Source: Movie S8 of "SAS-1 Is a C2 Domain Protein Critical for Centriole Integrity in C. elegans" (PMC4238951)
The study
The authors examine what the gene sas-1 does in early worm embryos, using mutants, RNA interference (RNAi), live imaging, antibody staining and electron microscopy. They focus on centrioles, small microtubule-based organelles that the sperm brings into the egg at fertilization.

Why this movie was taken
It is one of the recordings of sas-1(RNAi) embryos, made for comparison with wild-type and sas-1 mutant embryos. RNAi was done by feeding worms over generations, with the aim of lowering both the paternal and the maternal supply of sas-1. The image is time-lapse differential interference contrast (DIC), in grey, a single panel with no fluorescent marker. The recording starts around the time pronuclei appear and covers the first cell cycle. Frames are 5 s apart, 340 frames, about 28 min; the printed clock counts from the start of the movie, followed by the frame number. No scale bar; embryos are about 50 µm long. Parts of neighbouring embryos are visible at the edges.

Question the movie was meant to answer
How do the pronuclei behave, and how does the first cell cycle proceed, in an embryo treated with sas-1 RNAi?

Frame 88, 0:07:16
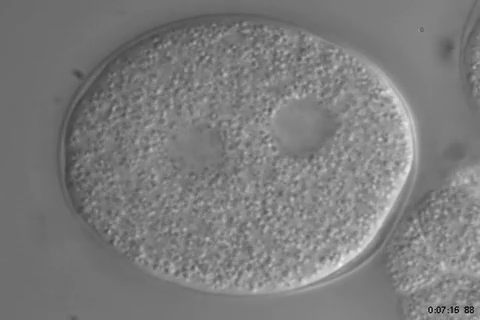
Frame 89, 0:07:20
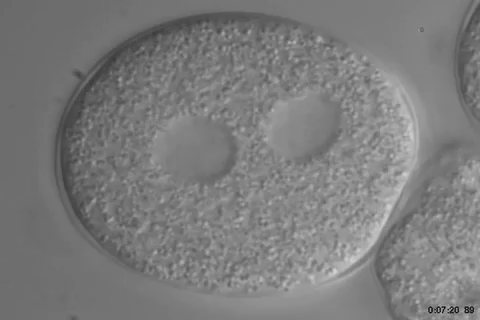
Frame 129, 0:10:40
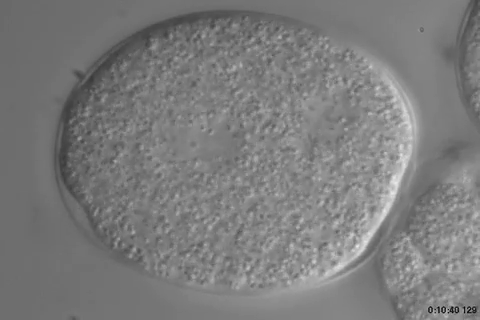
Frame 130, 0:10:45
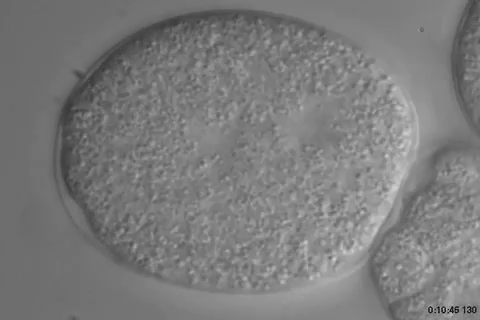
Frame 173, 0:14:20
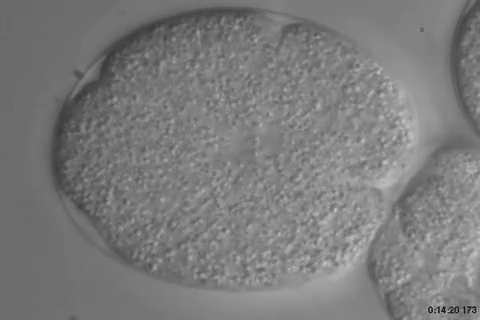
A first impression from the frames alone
Chromosome territories come together only after envelope breakdown, although the intact pronuclei had stalled. Seen: intact pronuclei stay about 15-17 µm apart for several minutes. After breakdown the territories close from about 13 to 6 µm within roughly 40 s, mainly because the one nearer the pole moves. Inference: loss of the envelopes, or the mitotic state, may switch on a capture mechanism that the pronuclear stage lacked. Candidates are mitotic growth of one surviving array that captures free chromosomes, or acentrosomal microtubules with motors. The refocus at frame 130 makes the starting distance uncertain, but the approach continues within the new plane.

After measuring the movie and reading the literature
Unmet nuclear regions converge after envelope breakdown
In one filmed worm egg treated to lose its centrioles, the egg and sperm nuclei drifted apart without touching, but once their envelopes broke down the clear regions they left moved together within about a minute, while granules took on a star-like pattern between them; what moved them is untested.

What is not tested comes first: this DIC movie shows neither chromosomes nor microtubules, it is one embryo, and no other movie opened can test the event (0 of 4). The mechanism is therefore inference.

In a normal worm zygote the sperm's centrioles organise microtubules that bring the two pronuclei together before their envelopes break down. This sas-1(RNAi) embryo belongs to the strong class in the source paper, whose pronuclei migrate "only very slowly".

The observation holds. The pronuclei approach to about 13.5 µm by frame 72, then separate to about 18 µm by frame 120, largely within one focal plane: a retreat, not just a stall. Granules enter the fading nuclei from about frame 126. A refocus at 129-130 hides the onset and adds a 4.2 µm step that I do not count. In the new plane the clear regions close from 13.1 µm at frame 130 to 6.9 at 138 and about 5.4 at 146, at all three smoothing scales, with one reversal of about 1 µm at 139-140. The near-pole region moves about 4.8 µm, the other about 2.3 µm.

Before breakdown no stable radial granule arrangement was found (best score 0.069 or less in 14 windows). From frame 130 it is marginal (0.074), and at 138-145 clear (0.11-0.12), centred between the regions. The same measure finds the monopolar array of Movie S7 (up to 0.18), but only weakly that of S5. The simplest reading is a microtubule array that grows at mitotic entry and gathers both chromosome sets. Stainings of strongly affected prophase embryos, without MTOC or clear microtubule network, fit this.

Several measurements go the other way. Granules beside the right region also move inward, at a third to a half of its speed, and on the left granule motion cannot be told from the region's own, so flow may contribute. The radial signal becomes clear only after most of the convergence. The refocus may have brought an existing array into view. Centrosome remnant and chromatin-made array look alike here, and envelope loss cannot be separated from mitotic state.

The paper's text as read, Fig. 4 and Fig. S6 do not report the retreat or the convergence. The nearest opened comparison is cow zygotes, where microtubules form around each parental set largely without centrosomes, and distant sets stay apart. What is left as new is a single-embryo description: unmet nuclear regions converge only after breakdown.

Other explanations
1. Bulk cytoplasmic flow or contraction (about 20%). For: granules right of and above the midpoint move left at 1.4 px/frame (130-132) and 2.0 px/frame (132-135), about a third to a half of the right region's roughly 4 px/frame; granules on the left move right at 1.7 px/frame in 135-138, when the left region has almost stopped. The left region's motion therefore cannot be separated from flow. Against: mean inward flow in the 60-110 px ring is only 0.02-0.04 µm/s, not significant in 135-138, and the right region outruns its surroundings. Correlations are low and vectors noisy. An aster could itself cause such flow.
2. Depth or focus artefact (about 10% for frames 130-138): the regions may lie at different depths. Against: motion continues for 40 s with no detected jump.
3. Shrinkage or uneven granule filling shifts centroids (about 10%). Against: in a check the right clear area translates, outer edge included.
4. Envelope loss itself, not mitotic state, as the switch: not separable here.

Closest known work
PMC8563290 (bovine zygotes, passages opened), the nearest in biology: microtubules assemble around two parental chromosome sets largely without help from centrosomes; adjacent arrays come to look like one, while sets 30-65 µm apart stay separate. Differs in species, distance and bipolar outcome.
PMC4238951 (source, passages opened): same movie; slow migration, monopolar spindles, missing MTOCs.
PMC12599939 (sas-1 null, 2025; passages opened): centriole integrity lost in early embryos; nothing on convergence in those passages.
PMC7544505, PMC8956289 (abstracts only): union of juxtaposed parental genomes in C. elegans. PMC5838244 (abstract only): aster and pronuclear migration with intact pronuclei.
Left as new: in one C. elegans zygote, unmet nuclear regions retreat, then close about 6 µm in 40 s after breakdown. No paper found measuring this (open-access titles and abstracts).

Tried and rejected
Granule velocimetry at 5 s spacing to separate flow from region motion: ambiguous, partly against. First radial map peaked at the embryo edge, probably from shading, in most main-movie windows; limiting it to the interior was a choice made after seeing this. Fixed-axis kymograph minima were noisy for the left region and gave about 7.8 µm at frame 138 against 6.9 by centroid. In the kymograph, some granule streaks on the left slope inward from about frame 115, before breakdown, though the regional mean is near zero. A first run of the radial test, which included S3, crashed and S3 was not rescored. S5 cannot test a gap closure. Movies S2, S4 and S6 not opened.

